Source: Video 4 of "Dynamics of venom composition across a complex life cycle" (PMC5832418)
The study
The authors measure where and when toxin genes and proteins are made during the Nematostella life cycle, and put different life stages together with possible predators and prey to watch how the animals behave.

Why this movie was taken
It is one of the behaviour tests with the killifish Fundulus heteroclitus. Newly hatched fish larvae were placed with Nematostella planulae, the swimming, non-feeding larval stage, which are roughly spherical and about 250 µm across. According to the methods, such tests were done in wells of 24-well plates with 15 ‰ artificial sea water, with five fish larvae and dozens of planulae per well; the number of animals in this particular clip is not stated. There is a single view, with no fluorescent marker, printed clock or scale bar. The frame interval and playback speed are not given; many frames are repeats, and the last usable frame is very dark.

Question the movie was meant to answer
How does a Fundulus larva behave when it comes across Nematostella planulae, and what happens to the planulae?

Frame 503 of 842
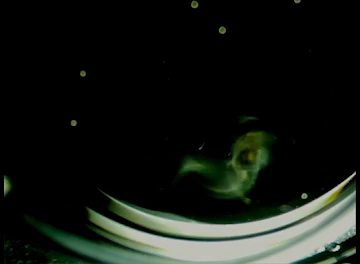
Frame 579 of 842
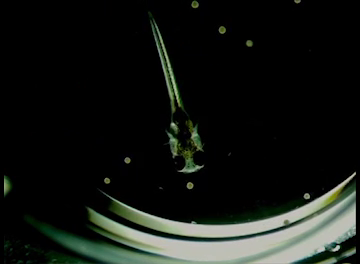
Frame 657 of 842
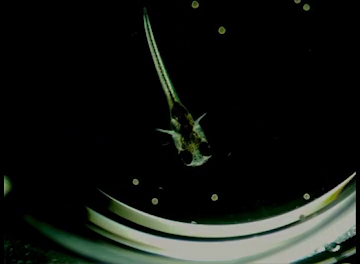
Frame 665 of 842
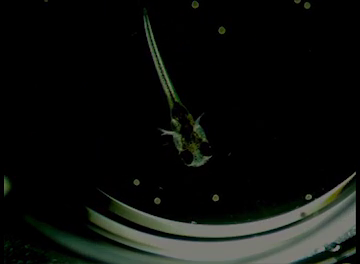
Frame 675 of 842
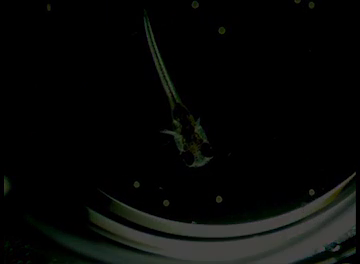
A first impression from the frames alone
A planula exposed at the second strike site seems to stay there and keep circling until the end, a possible sign of survival. Seen: after the fish leaves, a round planula lies close to where the sampled one had been. In later frames a planula occupies nearly the same place and shifts by up to about one diameter back and forth or round in small loops (503-675). After the cut a planula is again at that place and still loops (701-833). Inference: if it is one animal, cilia kept working long after the attack. The notes said that no handled planula could be followed far enough to judge survival, so this is the best candidate. Limits: it may be the untouched neighbour, it may have been covered and never taken, and identity across the cut is not proven.

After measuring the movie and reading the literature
Sea anemone larva keeps swimming after fish strikes
In one clip, one sea anemone larva that a baby killifish apparently took into its mouth and pushed out again went on swimming in small circles, and what is probably the same larva was still circling after a second strike.

The question is whether a planula seen beside the wall after a killifish larva's second strike is a handled animal, and whether it still swims. All claims rest on one movie, one fish and two strikes. Mouth contact, survival and identity through the cut could not be tested.

The observation holds. After removing repeated frames, one planula can be followed, with time gaps, from frame 497 to the fade at 685. From 545 it runs circles about one body diameter wide, radius 3.2 px, with 29 of 31 steps anticlockwise. After the cut a planula circles about the same centre, within 2 px, at radius 4.3 px, 23 of 25 steps anticlockwise. Another planula in these frames stays within about 1-1.6 px. Such loops, with the fish far away, are best read as ciliary swimming; Nematostella planulae can swim confined in circles (PMC13499137).

Which animal is it? Before strike 2 two planulae lay at the snout, A and a motionless B. The exposed planula appears about 2 px from A's place and 11 px from B's. Its half-maximum diameter (6.14 px) matches A (6.19), not B (6.60); so does its brightness. A had circled in the same sense and at a similar rate before any strike. I put A at about 0.75. Against it, between the strikes A circled clockwise in 24 of 25 steps, in a tighter loop, so it would have changed sense twice. Elongation is undecided, and anticlockwise turning is not special to A.

This changes the story. The first reader thought no handled planula could be followed. One can: A vanished under the lunging head at 303, came out at the snout midline at 329-339, was free by 345, and circled in view beside motionless B. Post-handling motility therefore rests mainly on the first strike, one of one. That A was truly inside the mouth is inferred. After strike 2 three planulae replace the three nearby, and none is seen eaten.

The source paper reports that fish expel planulae but not what becomes of them, and none of Figures 1, 6 and 7 plots it. Survival of rejected prey is known elsewhere, nearest in pufferfish larvae (PMC13594433) and toad tadpoles (PMC10442269). Release need not mean venom: small fish larvae lose prey through flow reversal (PMC7240303).

A test would film mouthing, recover the planulae, and score swimming, settlement and nematocyst discharge against unhandled siblings.

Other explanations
1. Exposed = B, moved about 11 px and started to swim (0.2). For: A's turning sense between strikes is opposite; low-threshold elongation resembles B; handling is reported to arouse Nematostella larvae (PMC13499137). Against: B is larger at half-maximum (6.60 v 6.14 px), dimmer, and had not moved for 240 file frames.
2. Exposed = C or a newcomer (0.05). Against C: at 497 it is still separately visible at the wall while the exposed one is already there.
3. Motion is flow from the fish or passive (0.1). Against: regular one-way loops continue with the fish far away, and the planula near (222,30) does not loop. No clean inert particle lies beside it, so this is not closed.
4. A different animal after the cut (0.15). For: other planulae moved in the gap; loop radius is larger (4.3 v 3.2 px) and elongation lower. Against: size, sense, turning rate and centre within 2 px.
5. A was never in the mouth, only covered (0.2). Against: it emerges at the snout midline.
6. Release was hydrodynamic, not venom rejection: larval fish lose prey 'in-and-out' through flow reversal (PMC7240303). Not excluded; it changes the meaning of the release, not the later motility.

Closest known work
Nearest: PMC13594433 (opened at passages): pufferfish larvae are captured and immediately regurgitated, and this is scored as survival, with many trials. Same kind of event; different prey and toxin. What is left as new here is one tracked case of a Nematostella planula still swimming after release, not a new principle.
PMC5832418 (opened; source): same movie, reports expulsion; does not follow the planulae.
PMC10442269 (opened at passages): fish mouth and reject toad tadpoles; some die of injuries and only one was eaten. Same question in another animal, with counts.
PMC7240303 (opened at passages): 'in-and-out' loss of prey by larval fish; a non-venom cause of release.
PMC13499137 (opened at passages): Nematostella planulae can swim confined in circles, cilia beat without neuronal input, and handling arouses them. Makes the circling ordinary; no predator.
PMC10936874 (opened at passages): mummichogs described as known predators of Nematostella larvae; the passages read do not follow larvae after mouthing.
PMC11019245 (opened; no match for circling terms): Nematostella larval swimming under light.

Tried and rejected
- Automatic nearest-blob tracking of A between the strikes locked on to the well wall, and a centroid tracker drifted into the fish head. Replaced by a tight, high-threshold component tracker.
- Revolutions per file frame were dropped because frames repeat and some samples are missing; the step per unique image was used instead.
- Cropped looks by eye could not tell A from B; elongation could not either.
- Fixed-threshold size could be biased by background, so half-maximum size was added; it gave the same order.
- Turning rate as a signature of A is weak: few other loopers could be measured.
- Bright bodies beside the fish at 513-515 could not be told from a fin, so the exact release of the third planula is not claimed.
- The debris particle gave no clean track as an inert control.

